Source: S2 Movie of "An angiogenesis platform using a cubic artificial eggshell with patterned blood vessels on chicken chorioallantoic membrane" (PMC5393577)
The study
The authors grow chick embryos from embryonic day 3 in a transparent cubic artificial eggshell (polycarbonate frame, six oxygen-permeable PDMS membranes) and test whether the structure of a side wall affects blood vessels of the chorioallantoic membrane (CAM), the embryo's vascularised respiratory membrane.

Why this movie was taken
It is the patterned-wall time-lapse; a companion movie shows a flat wall. The patterned wall is three bonded PDMS layers: an inner layer with a small hole (in the study, white ink was added to this layer to make vessel boundaries clear), a middle layer hollowed into a straight channel joined to an air chamber, and a closed outer layer. Filmed with a Leica Z16APO digital microscope; no fluorescent marker or drug is mentioned. Caption: day 3 to about day 8. Frame interval, scale, and this wall's channel and chamber sizes are not stated; the layout between title and logo is unconfirmed.

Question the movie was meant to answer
Do CAM blood vessels appear at the patterned side wall, when, and how are they arranged relative to its hole, channel and chamber?

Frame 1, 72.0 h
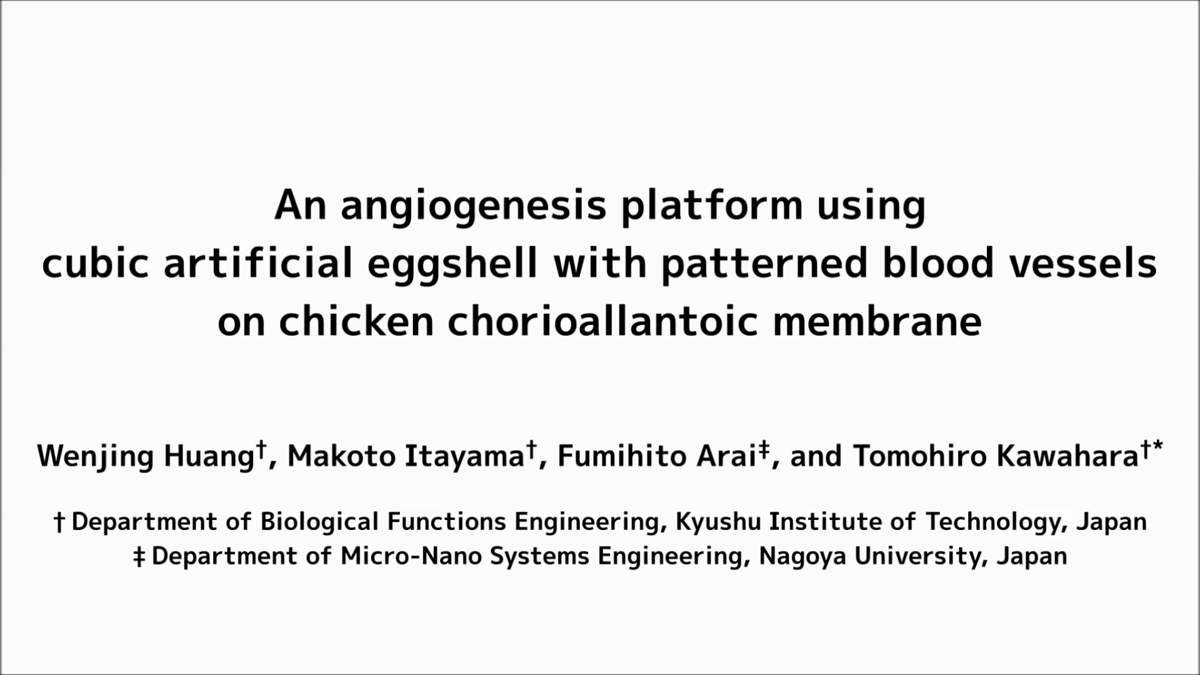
The system is a chick embryo growing inside a clear cube whose PDMS walls replace the shell and pass oxygen. In normal eggs, the vitelline vessels spreading over the yolk sac supply the embryo at day 3, while the allantois is only starting to bud from the hindgut. Over the next days the allantois balloons outward and its mesoderm fuses with the chorion to form the CAM. Allantoic arteries and veins feed a growing plexus there, which takes up oxygen and releases carbon dioxide against the shell. Endothelial cells extend this network by sprouting and by splitting existing vessels, guided by VEGF, oxygen level and blood flow, and remodel it into a branching tree.

The experiment asks whether wall structure can bias that arrangement. The hole, channel and air chamber probably make oxygen supply uneven across the wall, so vessels might gather or align near the better-supplied region; contact, wall stiffness or simply where the expanding membrane first touches could also matter. Haemoglobin in the blood should make vessels stand out without a label, against the white ink if this wall contains it.

This frame is only the title card, so it shows no tissue: the embryo's state and any vessels at the wall cannot yet be judged.

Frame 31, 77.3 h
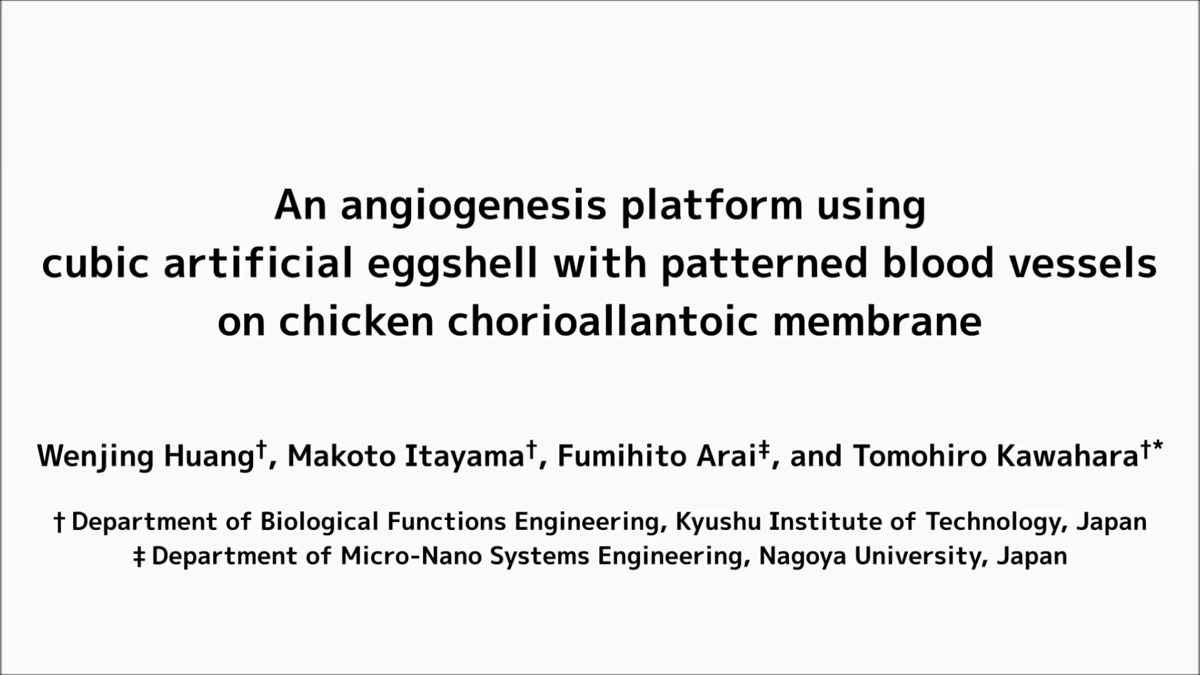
The embryo and its membranes are still out of view: the title card is unchanged, so this interval says nothing about whether the allantois has expanded or vessels have reached the patterned wall. The unchanged card is not evidence that the wall was bare or that growth had paused.

The hours assigned to these frames probably do not represent developmental time either, since they are worked out from frame number and the card takes up part of the count. The first view of the wall may therefore show an embryo close to day 3, whatever its label says. In normal eggs at that age the allantois is a small sac that has not yet fused with the chorion, so any vessels seen early near the wall would more likely belong to the yolk sac than to the CAM. That distinction will matter when judging when CAM vessels first arrive.

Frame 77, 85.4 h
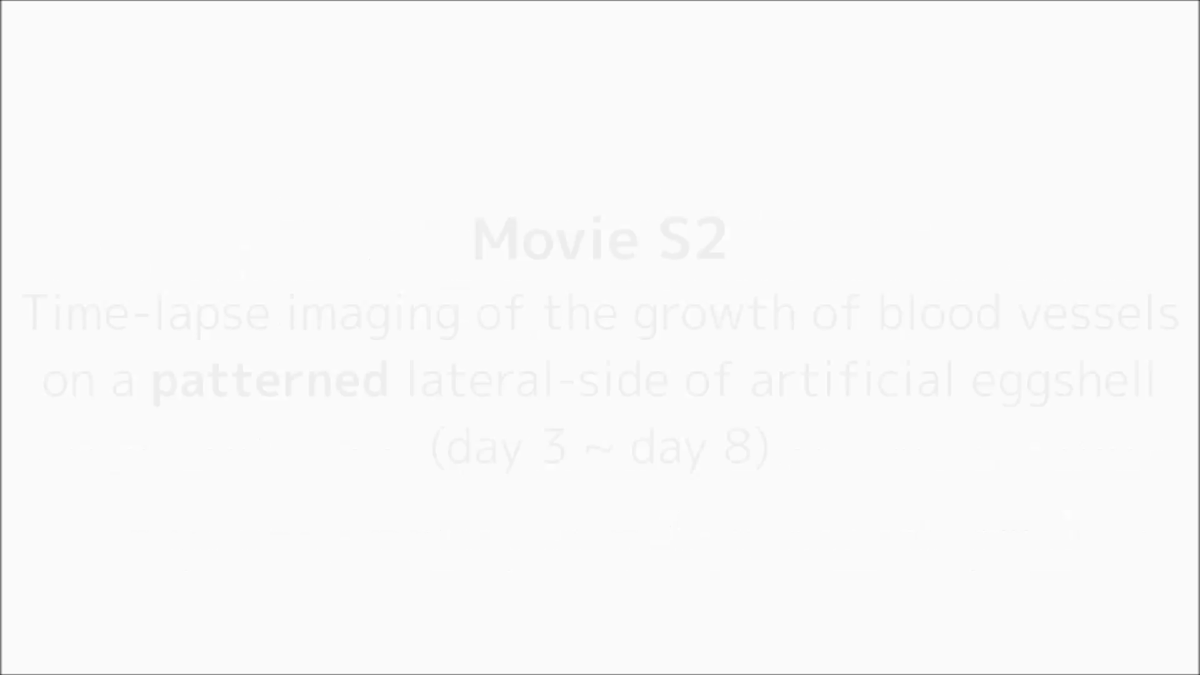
The embryo is still unseen: a second, faint caption card has replaced the first, so this interval shows no vessel growth and no absence of it. The card confirms that the view will be of a patterned lateral wall from day 3 to about day 8, and it supports the earlier caution that the assigned hours run ahead of the embryo's real age.

A side wall adds a biological delay. In normal eggs the embryo lies uppermost on the yolk, and the allantois emerges beside it, fuses with the chorion, then spreads outward and down along the shell. If the same happens in the cube, CAM vessels should reach this wall only after the membrane has expanded across to it. Their first appearance would then report membrane arrival as well as local sprouting, so vessels lying near the hole or channel would not by themselves prove that the pattern attracted them.

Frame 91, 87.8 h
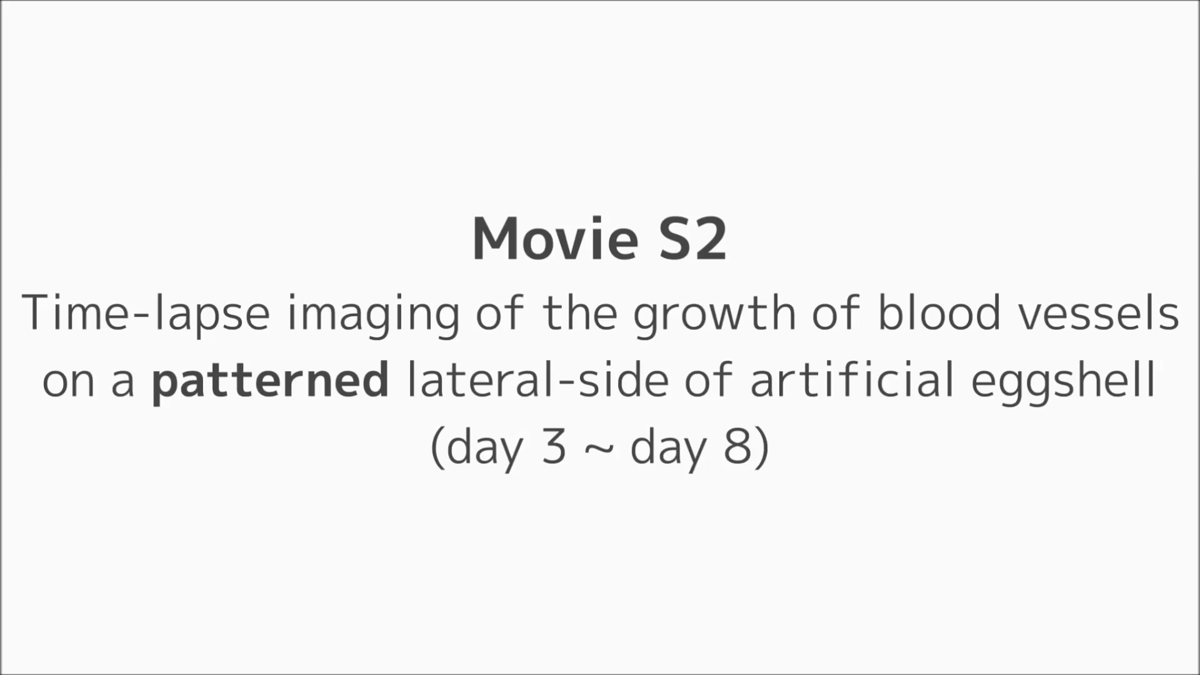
The embryo and the wall are still out of view. The caption card has only darkened, without yet reaching full strength, so nothing can be said about vessel growth over this interval, and the embryo's age remains unknown beyond the card's range of day 3 to about day 8.

When tissue does appear, the order of events should help separate the explanations raised earlier. If the CAM simply expands across the wall, vessels should enter from one edge as a front and cross the hole and channel without changing course. If the pattern biases growth, perhaps through local oxygen, branches should bend, converge or thicken beside those features after the membrane has arrived. Thickening alone would be ambiguous, because CAM vessels normally widen as blood flow through them rises, so the flat-wall companion movie would be needed for comparison.

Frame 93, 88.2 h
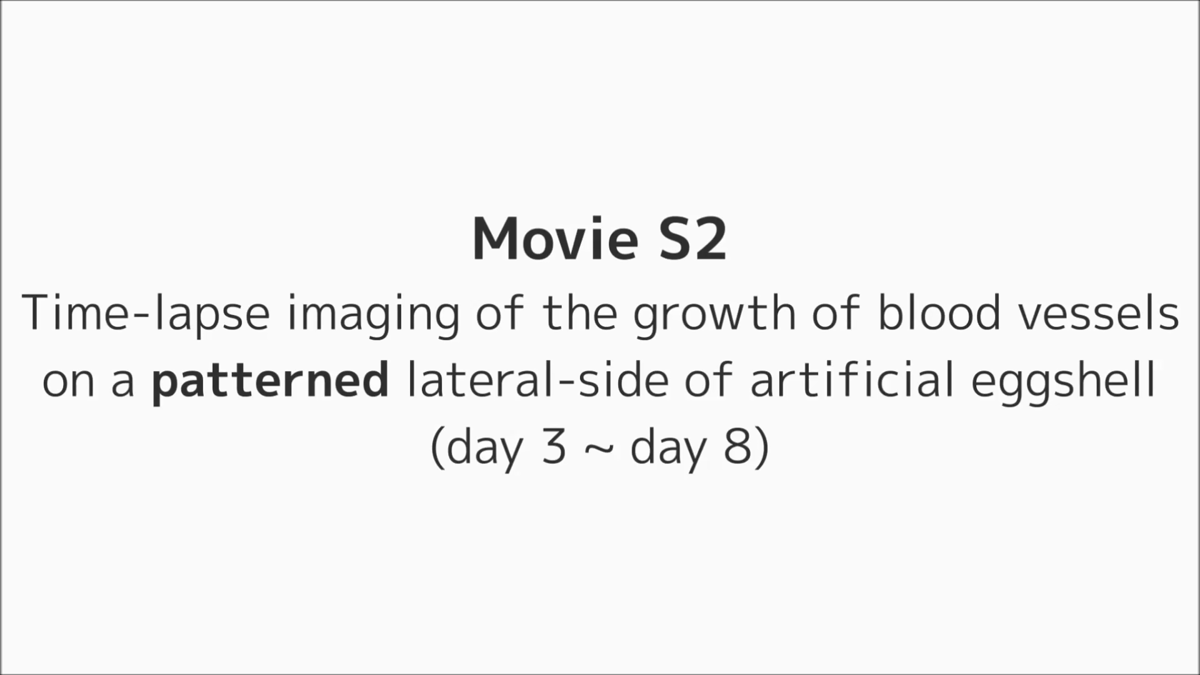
The embryo and its vessels remain out of view, so this interval gives no evidence about membrane arrival, sprouting or any response to the wall. Only the caption has darkened further.

One further test may help once tissue appears. In the normal CAM, allantoic arteries bring oxygen-poor blood from the embryo and the allantoic vein returns oxygen-rich blood. If colour is resolved well enough, a difference between darker and brighter blood in vessels at the wall would suggest that the membrane is taking up oxygen. That would not show that uptake occurs at the hole or channel, because blood may have been oxygenated elsewhere in the membrane before reaching this wall.

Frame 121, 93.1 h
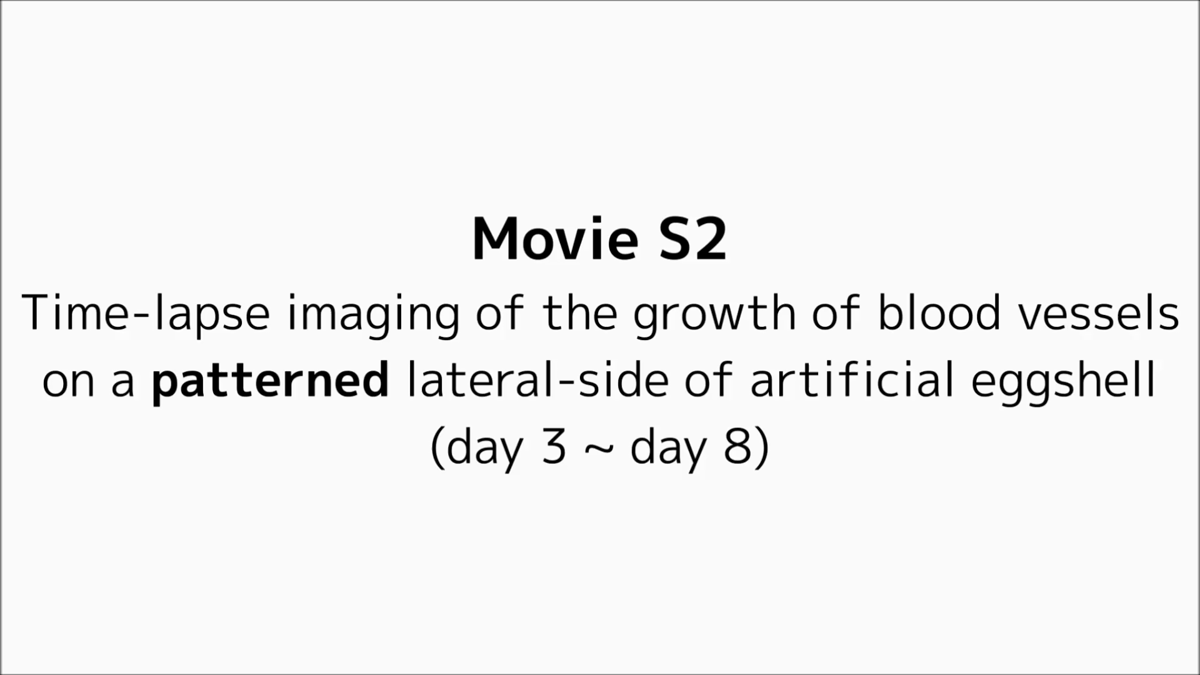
The embryo and its membranes are still out of view. The caption only finishes darkening and then holds, so this interval shows neither vessel growth nor its absence at the patterned wall.

My first note leaned toward vessels gathering where oxygen is better supplied, but the opposite is also plausible. In many tissues, low oxygen stabilises HIF, which raises VEGF and promotes sprouting, while ample oxygen dampens that signal and lets fine capillaries be pruned. A well-supplied hole or channel could therefore end up with fewer small vessels, even if larger ones persist nearby. Once tissue appears, the density of fine branches and the course of large vessels should be judged separately, because oxygen could affect them differently.

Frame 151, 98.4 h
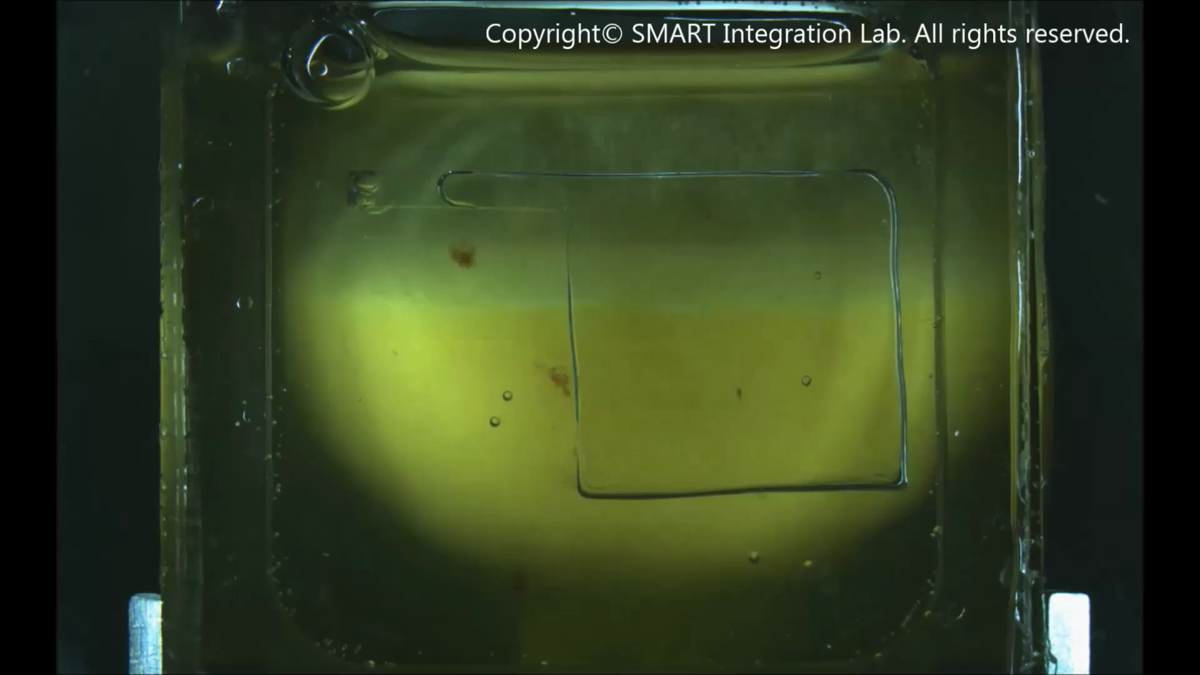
The yolk now comes into view pressed against the patterned wall, and no vessels lie across it yet, so neither CAM nor yolk sac circulation has visibly reached this side. The yolk mass, rounded below, meets a paler layer above along a nearly level line. That flat boundary suggests fluids settled by density: probably albumen, or the subembryonic fluid that the young yolk sac pumps beneath the embryo, lying over denser yolk. The embryo itself is not seen; it probably floats higher up.

The chamber outline spans this boundary, with the channel running off its upper corner beside the paler layer, so the two features may face different contents before any membrane arrives. The wall looks clear, so white ink is probably absent here. Two small brownish patches neither branch nor connect to a vessel, and could be debris or stray blood. This bare wall fits an embryo near day 3, as suspected, and gives the baseline for judging vessel arrival.

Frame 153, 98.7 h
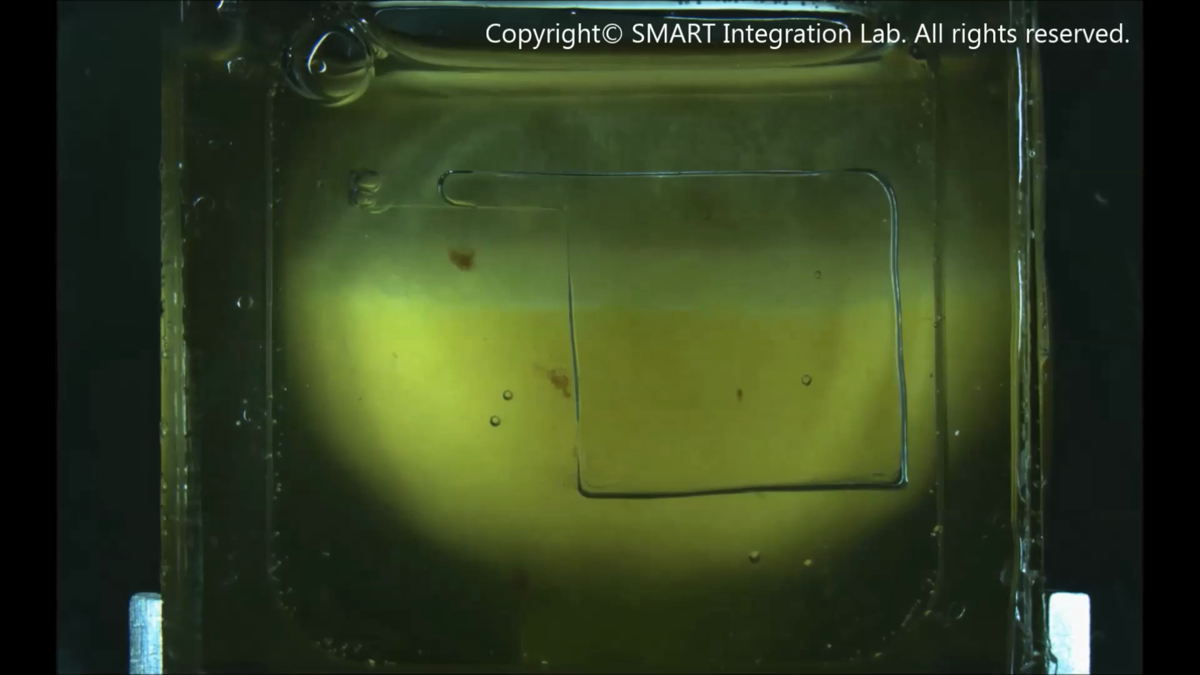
No vessel has reached the patterned wall over this short interval: the yolk and the paler layer above it are still crossed by no branching red lines, either inside the chamber outline or along the channel. The wall therefore remains at its baseline before membrane arrival, with no sign yet of a response to the pattern.

The only possible change is a very slight settling of the contents. The upper brownish patch and the boundary above the yolk sit a little lower, while the small bubbles and chamber outline stay in place. The patch is therefore probably in the egg contents rather than stuck to the wall, though it still shows no connection to a circulation. Such a small shift could come from yolk settling, fluid redistribution or embryo movement, and is too slight to count as growth.

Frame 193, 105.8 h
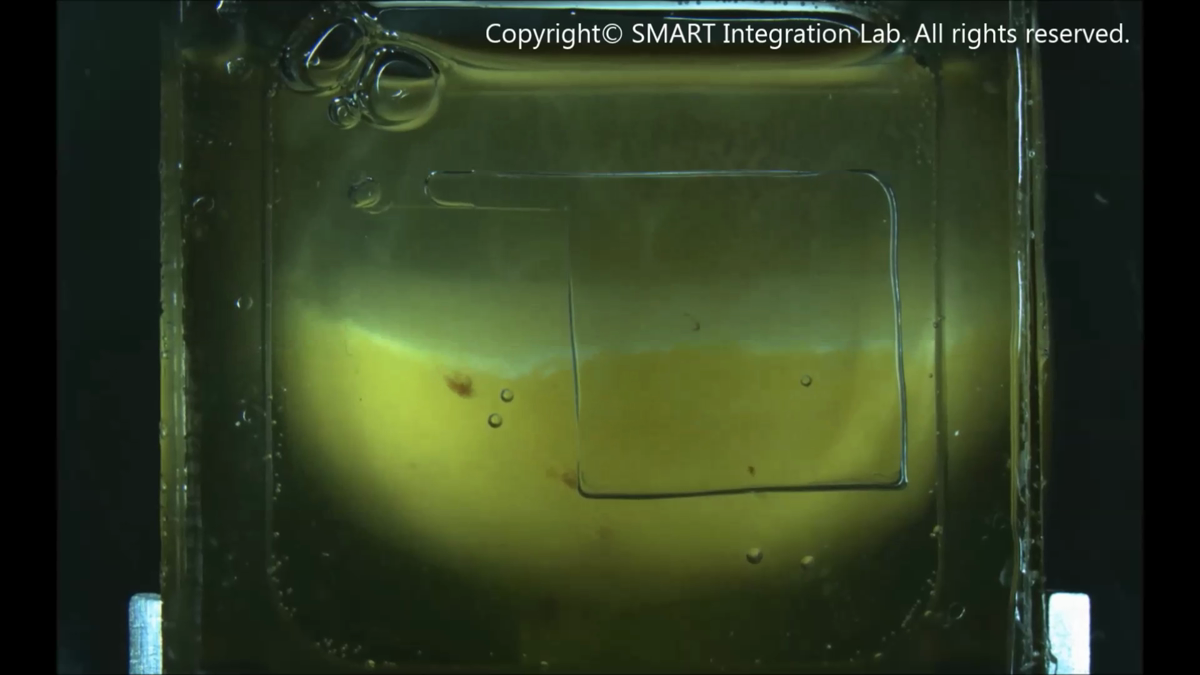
The pale fluid layer is deepening over the yolk, and the surface facing the wall is sliding downward. The yolk boundary sinks and turns from nearly level to uneven with a whitish edge. The upper brownish patch sinks faster, crosses that boundary and ends in front of the yolk, while the wall bubbles stay fixed.

A patch that keeps its shape across the boundary probably lies on a membrane covering both layers, such as the vitelline membrane or yolk sac. This favours subembryonic fluid over albumen for the pale layer. In normal eggs the yolk sac epithelium pumps ions and draws in water from the albumen during these days, swelling and stretching the yolk. The two patches move closer together, so the surface is not simply turning as a rigid sheet. Sagging yolk or embryo movement could also contribute.

No branching vessel is resolved at the hole, channel or chamber, so this movement gives no evidence of a vascular response.

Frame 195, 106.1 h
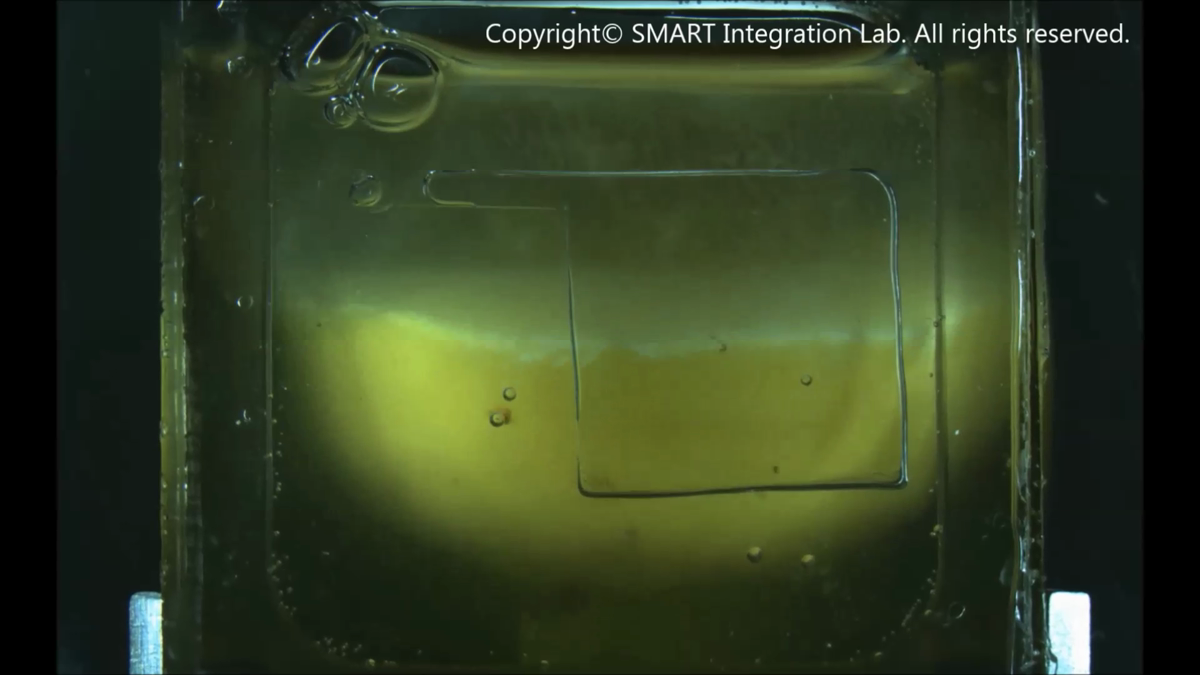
The yolk surface shifts abruptly, mainly sideways, beneath the patterned wall. The upper brownish patch moves down and across to the fixed wall bubbles, about five times as far as in the recording steps just before and after, while the lower patch, now fainter, appears to pass behind the chamber's corner. Small specks drift the same way, showing that a broad area is moving. The higher markers also descend while the lower ones move almost level, and the two patches draw closer, so the yolk is probably rolling while its covering membrane sags or changes curvature.

The wall features and the bubbles in the channel hold still, so the contents moved rather than the camera. A jump this sudden fits a slip of the yolk, a jolt during handling or a gap in recording better than steady growth or fluid uptake; embryo movement could also contribute. The whitish, uneven edge shifts sideways too, but the yolk boundary does not sink further overall, so this interval adds no evidence that the fluid layer is deepening.

No branching vessels are resolved at the hole, channel or chamber, so there is still no visible vascular response.

